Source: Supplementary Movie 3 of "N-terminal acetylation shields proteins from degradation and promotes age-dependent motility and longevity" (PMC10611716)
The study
The authors study NatC, an enzyme complex that acetylates the N-terminus of many proteins, in human cell lines and in Drosophila melanogaster. In flies they deleted most of the coding sequence of Naa30A, the gene for the catalytic subunit of NatC, and examined adult animals, including male reproduction.

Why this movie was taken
It is part of an examination of the testes and sperm of deletion males. It shows sperm from Naa30A deletion males (y1, Naa30Δ74/Y); a companion movie, Supplementary Movie 2, shows sperm from control males (y1/Y). Single panel, greyscale; it appears to be label-free transmitted light with a relief-like (DIC-type) contrast, but the text available does not state the microscopy method. No fluorescent marker is mentioned. 75 frames, 512 by 512 pixels; the frame interval is not given and no clock is printed. Scale bar 20 µm.

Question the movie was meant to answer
Do sperm from males lacking Naa30A move, and how does their movement compare with that of control sperm?

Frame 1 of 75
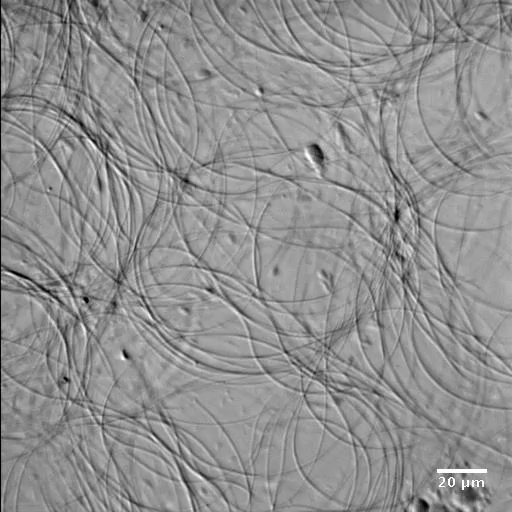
These are fruit-fly sperm, cells that are almost entirely tail. Known from other work, a Drosophila melanogaster sperm is nearly 2 mm long, with a needle-shaped nucleus of about 10 µm at one end. Its flagellum holds a microtubule axoneme flanked by mitochondrial derivatives. Dynein arms slide neighbouring microtubule doublets past one another using ATP, and because the doublets are tethered, that sliding becomes bending waves that travel along the tail. Sperm develop as interconnected cysts of 64, are individually wrapped in membrane, then coil and pass to the seminal vesicle, where motile sperm are stored.

These males lack most of Naa30A, so the movie asks whether sperm made without this NatC catalytic subunit can still drive that beat. The mutant testis has clearly built long flagella: smooth, slender tails sweep in arcs and loops and run beyond a field only about 200 µm wide. Many can be followed singly, which suggests that individualization succeeded for at least those, while others lie alongside each other in strands. I cannot pick out nuclei with confidence, and the teardrop body about 10 µm long beside one strand may be residual cytoplasm or another cell. One frame says nothing about beating; curved tails could be bending actively or simply coiled at rest.

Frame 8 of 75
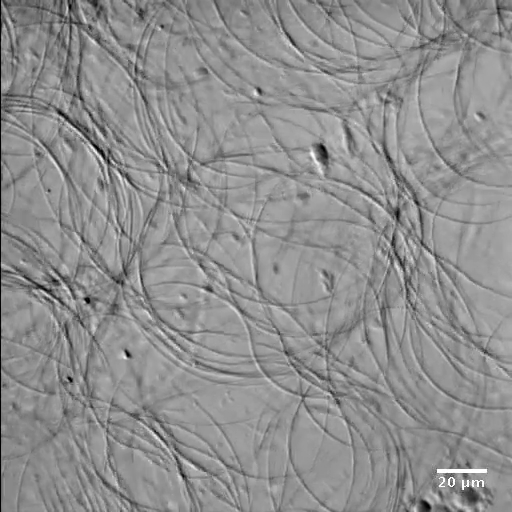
The mutant tails are moving, and unevenly, which points to force made inside the sperm. In the strand near the teardrop body, tails spread apart and regroup below a crossing point that barely shifts, and a tail that leaves the strand's outer edge swings about 6 µm sideways, while a tail near the centre of the field holds its S-shaped course and the broad arcs farther out keep nearly the same curvature. Bulk flow or stage drift would carry everything together, yet the small particles among the tails shift by only a micrometre or two, and not all the same way. The teardrop body also moves about 2 µm, probably nudged by neighbouring tails.

The likely driver is dynein sliding in the axoneme, so at least some sperm lacking Naa30A probably retain working motors and ATP. Tails that press on one another can also be displaced passively, so I cannot say what fraction beats. Without a frame interval, beat frequency is unknown, and comparison with control needs the companion movie.

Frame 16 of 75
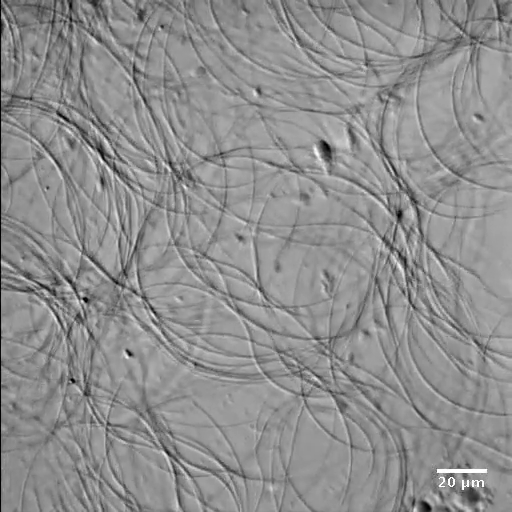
The mutant sperm keep moving without the mass travelling anywhere, so the activity is sustained rather than a single twitch. Below the crossing point next to the teardrop body, tails cross, separate and bunch differently from one frame to the next, while the crossing itself moves only about a micrometre. It probably acts as a pivot, where entangled or adhering tails turn bending into local shuffling instead of forward swimming. Bends cannot be followed inside that crowded strand, but the tail leaving its outer edge stays in view: it sinks back about 3 µm and then swings out again by more than 5 µm, and the stretch nearest the strand turns before the farther stretch does, as a bend running outward along the tail would make it.

The teardrop body and the slender body beside it both shift a little over 1 µm the same way, whereas more distant particles barely move, which supports the earlier idea that neighbouring tails push it. Several broad arcs still hold their curvature. Those sperm may be inactive or pinned, but a smooth tail sliding along its own length would also look still, so they cannot yet be counted as immotile.

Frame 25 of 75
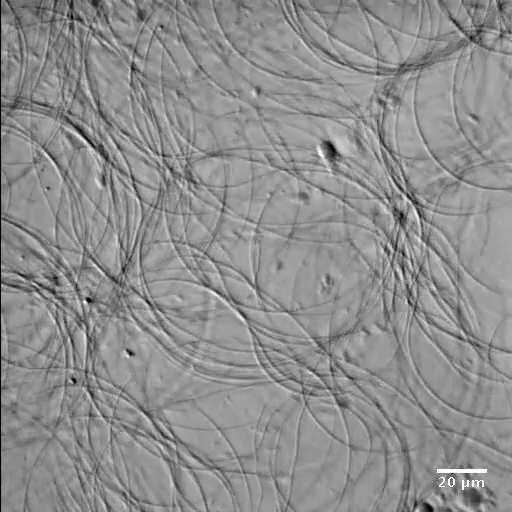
A bend now travels along a single tail in this mutant sample, the clearest sign so far that axonemes lacking Naa30A beat. On the tail that leaves the strand's outer edge, a crest stands close to the strand and moves outward frame by frame, at very roughly 5 µm per frame, until it passes out of the field; the tail then sinks back behind it. Its neighbourhood is almost empty, so pushing by other tails is an unlikely cause, though its hidden base could still be shaken by the strand.

Tails are also gathering sideways. Along the upper edge, arcs that were spread out close into a compact strand over several successive frames and stay there, and tails on the opposite side of the field draw into a tighter bundle. Neighbouring beating tails probably press into alignment through contact and fluid coupling, although adhesion could help hold them and inactive tails could be swept along. The crossing beside the teardrop body stays within about 2 µm while the tails below it regroup, which supports its role as a pivot. The slender body fades, probably by leaving the focal plane, so some movement is in depth. The large arcs beyond the strand barely change, and no sperm can be followed swimming forward.

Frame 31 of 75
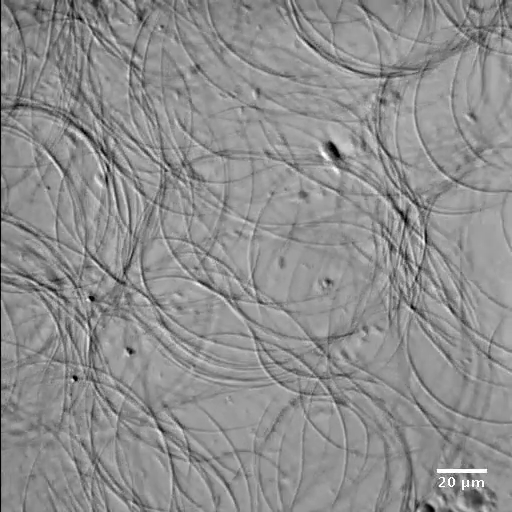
The mutant tails are still changing shape, and the bending is progressive rather than random jitter. Below the crossing beside the teardrop body, tails on the outer side bow outward over several successive frames and meet others again at a second crossing about 35 µm farther along. Bends growing between two points of contact are what active flagella would produce if entanglement restrained them there, though tails could also be pushed outward by active neighbours. The first crossing shifts only about 2 µm, so it still behaves as a loose pivot.

On the tail outside the strand, a new bow swells by about 5 µm next to the strand while the stretch farther out moves the opposite way by 3–4 µm, so a second bend is building behind the one that passed. Near the centre, tails keep their S-shaped course, which may be a resting curve or a pinned one. The strand along the upper edge is partly fanning out at one end, so the gathering I described as lasting was at least partly temporary, which argues against firm adhesion there. The teardrop body now presents a narrower profile, probably because neighbouring tails have turned it. Net forward swimming is still not evident.

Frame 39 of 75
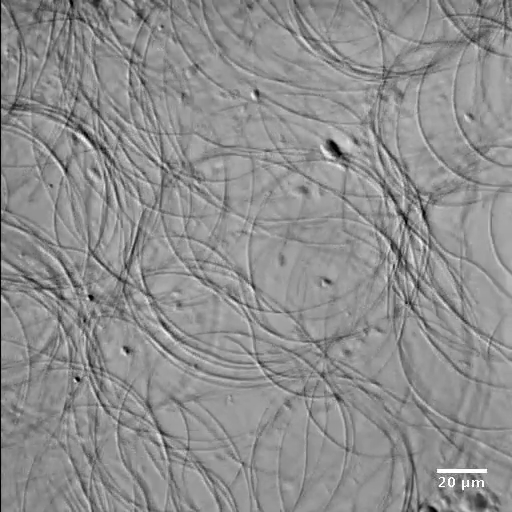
A single mutant tail now goes through repeated bending in the nearly empty space outside the strand, so at least this axoneme almost certainly makes its own force. It is the tail already seen there, still joined to the strand's edge: a crest forms near the strand and runs outward, the tail drops back, and by the end of the interval it is S-shaped again with the next crest behind the first. Its sideways swing is about 8 µm and one cycle takes roughly seven or eight frames, faster than its earlier bends. Another arc has entered beyond it. The outward direction assumes that the frames are closer together than half a beat.

Inside the strand, tails bunch along the inner edge just below the first crossing, which still holds its place. The second crossing loosens late, suggesting a temporary contact. The upper-edge strand fans out further, again arguing against firm adhesion. The teardrop body broadens again, probably by turning, though focus could contribute. Distant arcs stay largely unchanged, and forward swimming remains unproven.

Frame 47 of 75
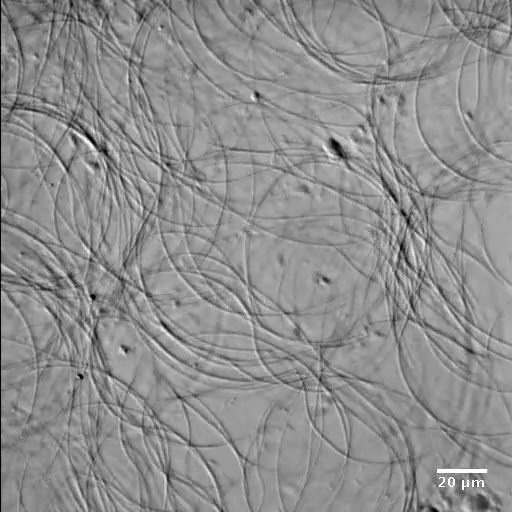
Bending among the mutant sperm is now also prominent well over 100 µm from the strand beside the teardrop body. Between and below two small dark particles, tails that ran together along one curve first swing outward in a broad bow, then separate, so that some now run on a steeper course while others continue outward. Both particles shift by only about 1 µm, so local flow or drift cannot easily account for this. Travelling bends in several neighbouring flagella are the likelier cause, although one active tail could sweep inactive ones with it.

Because a fly sperm is far longer than this field, both busy sites could include parts of the same cells, and they do not give a count of motile sperm. In the original strand, tails loosen toward its inner side below the persistent crossing, reversing the earlier bunching there. The nearby large arcs remain almost unchanged, and these repeated local changes still show no measurable forward swimming.

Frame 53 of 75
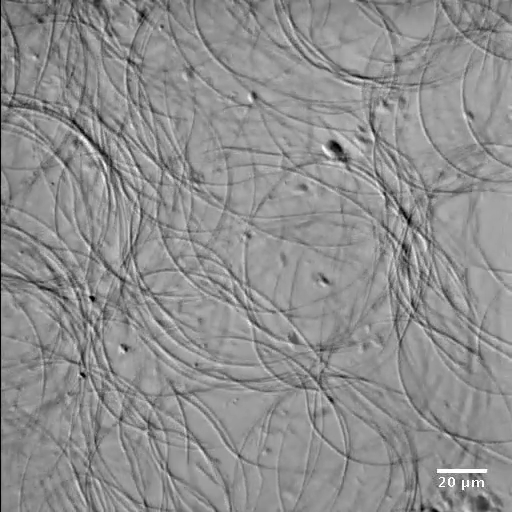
The mutant sperm keep reshaping over several successive frames, as expected if bends travel along flagella instead of tails merely flickering in place. Between the two small dark particles, tails first draw into a tight crossing, then bow away from it on the side facing a neighbouring particle, while farther along tails regroup into a lower, broader sweep. The particles themselves shift by only about 1 µm, so dynein-driven bending still explains this better than flow, although active tails may be carrying passive ones.

In the strand beside the teardrop body, tails fan out on the outer side above the persistent crossing, a stretch that was quieter before, and the crossing again holds within about 2 µm. The upper-edge arcs close up again after fanning out, showing that their alignment is repeatedly reversible and probably depends on contact and fluid coupling more than lasting adhesion. The teardrop body again looks rounder, consistent with turning. Many broad arcs scarcely change, and no sperm visibly swims forward.

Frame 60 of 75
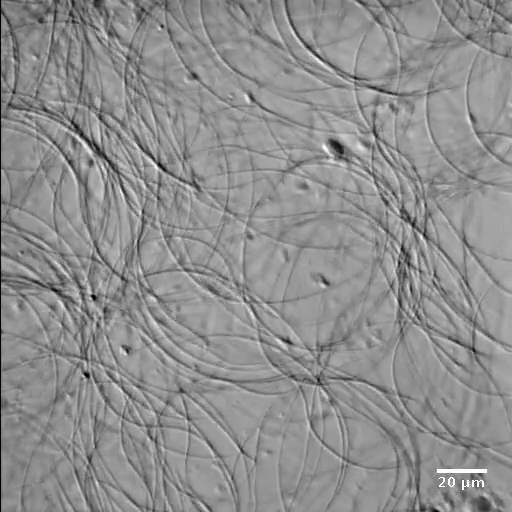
The mutant tails keep bending around the same points of contact, so the activity has not run down. Above the persistent crossing, tails that had fanned out gather into a few nearly parallel, outward-bowed courses. They span from a second meeting point, near the slender body, to that crossing; the upper point shifts by only about 1 µm and the crossing by roughly 3 µm. Bends that change between two nearly fixed ends are what dynein sliding would produce in entangled flagella, although active tails may be shaping passive neighbours.

Outside the strand, the arc in the sparse area shows its whole curve midway through the interval, and then its upper stretch blurs while its lower stretch stays in view, so part of it has probably moved in depth rather than swum away. Beside it, a tail leaving the strand swings steadily outward by about 4 µm. Another tail now arcs from the upper-edge group to the upper meeting point, having swung there or risen into focus. The teardrop body scarcely moves, so stage drift is unlikely. Several large outer arcs move by no more than about 2 µm, and forward swimming is still not visible.

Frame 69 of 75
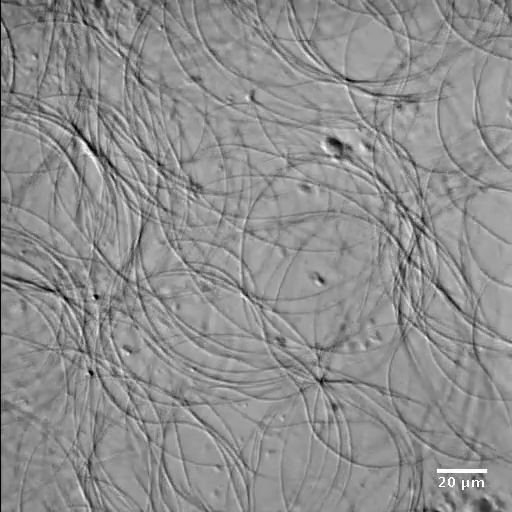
The mutant sperm are still generating bends, and the contacts between them are proving temporary. The crossing beside the teardrop body, which I treated as a lasting pivot, has loosened: its tails now spread past that point and pinch together about 15 µm farther along the strand. The upper meeting point near the slender body also opens, while upper-edge tails close into a tight crossing. Contact points that form and dissolve as tails bend fit entanglement better than permanent adhesion.

Near the two small dark particles, a narrow bundle loosens and then tightens again, and the arcs sweeping away from it spread apart. The particles shift by no more than about 2 µm, so drift still explains little. Some tails move slowly and steadily instead of in cycles. The tail swinging out of the strand gains another 7 µm or so, and one large outer arc, which crept a few micrometres toward the strand early on, now moves away from it by roughly 4 µm. These slow sweeps could be weak beating, or the pull of an active stretch elsewhere on the same long cell. Dynein-driven bending thus probably persists without Naa30A, but forward swimming is still not evident.

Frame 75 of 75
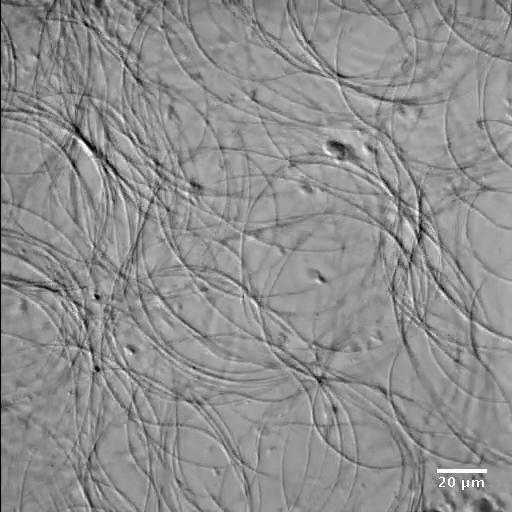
The mutant sperm are still bending as the movie ends, with no sign of running down. On the outer side of the strand beside the teardrop body, tails that had spread apart gather progressively into a smooth outward bow, while those below the pinch fan out again. This change fits bends passing along flagella that are loosely held by neighbours, although active tails could be sweeping inactive ones along.

The large outer arc keeps moving sideways in the same direction, by another 3 µm or so, and the upper-edge crossing shifts 4–5 µm. One small dark particle moves about 3 µm while the other hardly moves, so tails probably push it locally. Several tails still meet at one almost stationary point near the field's centre, perhaps snagged there.

Dynein-driven motility therefore probably survives loss of Naa30A in at least some sperm. Forward swimming, beat frequency and the motile fraction remain unresolved, and any subtler defect requires comparison with the control movie.

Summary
A fly sperm is almost all flagellum. In other work, axonemal dyneins slide microtubule doublets and tethering turns the sliding into travelling bends. These mutant males built long, slender tails (frame 1), which kept changing shape through frame 75 without slowing. The clearest evidence is one tail outside the strand beside the teardrop body: bends form near the strand and run outward along it, with crests around frames 20–23, 33–35 and 40–43, and its sideways swing is about 8–9 µm. Within the strand, a crossing acted as a loose pivat until it opened by 69. Upper-edge tails gathered by 25, fanned out by 39, closed again by 53 and formed a tight crossing by 69–75. These reversible changes fit active bending constrained by entanglement, with contact and fluid coupling probably aligning neighbours. Other tails hardly bend: a central one keeps the same S-shape from frame 1 to 47. Others sweep slowly, one by about 17 µm between 53 and 75. Some particles moved only slightly between notes but farther overall: one of the two small dark ones by about 13 µm, the other by about 5 µm, while another elsewhere moved the opposite way. Local transport or slow flow therefore contributes, but uniform stage drift does not explain it. No interval is given, so times are frame numbers.

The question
Partly answered. Sperm lacking Naa30A move, and at least one tail carries bends that travel along it, so Naa30A does not seem strictly required for flagellar motility, unless NatC activity persists from another source. On that tail, crests followed each other 7 to 13 frames apart and moved outward at roughly 5–8 µm per frame; the direction assumes that the frames sample the beat densely enough. In the control movie, tails also bend and regroup without obvious forward swimming, and images lose their likeness over a similar number of frames (correlation between successive frames, after removing the static background, 0.79 in the mutant and 0.84 in the control). One isolated control tail sways about every five frames, but one tail per genotype says nothing about the average. So I see no gross loss of movement in the mutant, but this is not a matched comparison: sperm density differs, neither interval is given, and motile fraction and forward swimming could not be measured.

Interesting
First, tails repeatedly align and separate (25, 39, 53, 69). This could be coordination through contact and fluid coupling. I am moderately sure of the alignment and unsure of the cause. Dilution, changed viscosity and sparse tail labelling, in mutant and control, would test it.

Second, the teardrop body shifts about 8 µm overall and its profile changes (1, 39, 75). It may be residual cytoplasm, which could hint at imperfect individualization, or an unrelated cell. Stray bodies of several kinds also lie among the control sperm, so it need not reflect the mutation. Its movement is clear and its identity is a guess. DNA and membrane staining, individualization-complex markers in testes, and counts in controls would distinguish these.

Third, several tails converge on one point near the lower centre, which barely moves between frames 60 and 75. They may be snagged on glass or debris, or joined by incomplete individualization. The control has a similar nearly fixed convergence point, which favours snagging or entanglement over a mutant defect. I am fairly sure of the convergence and unsure of the cause. Focus series, gentle flow and electron microscopy of cysts could test this.

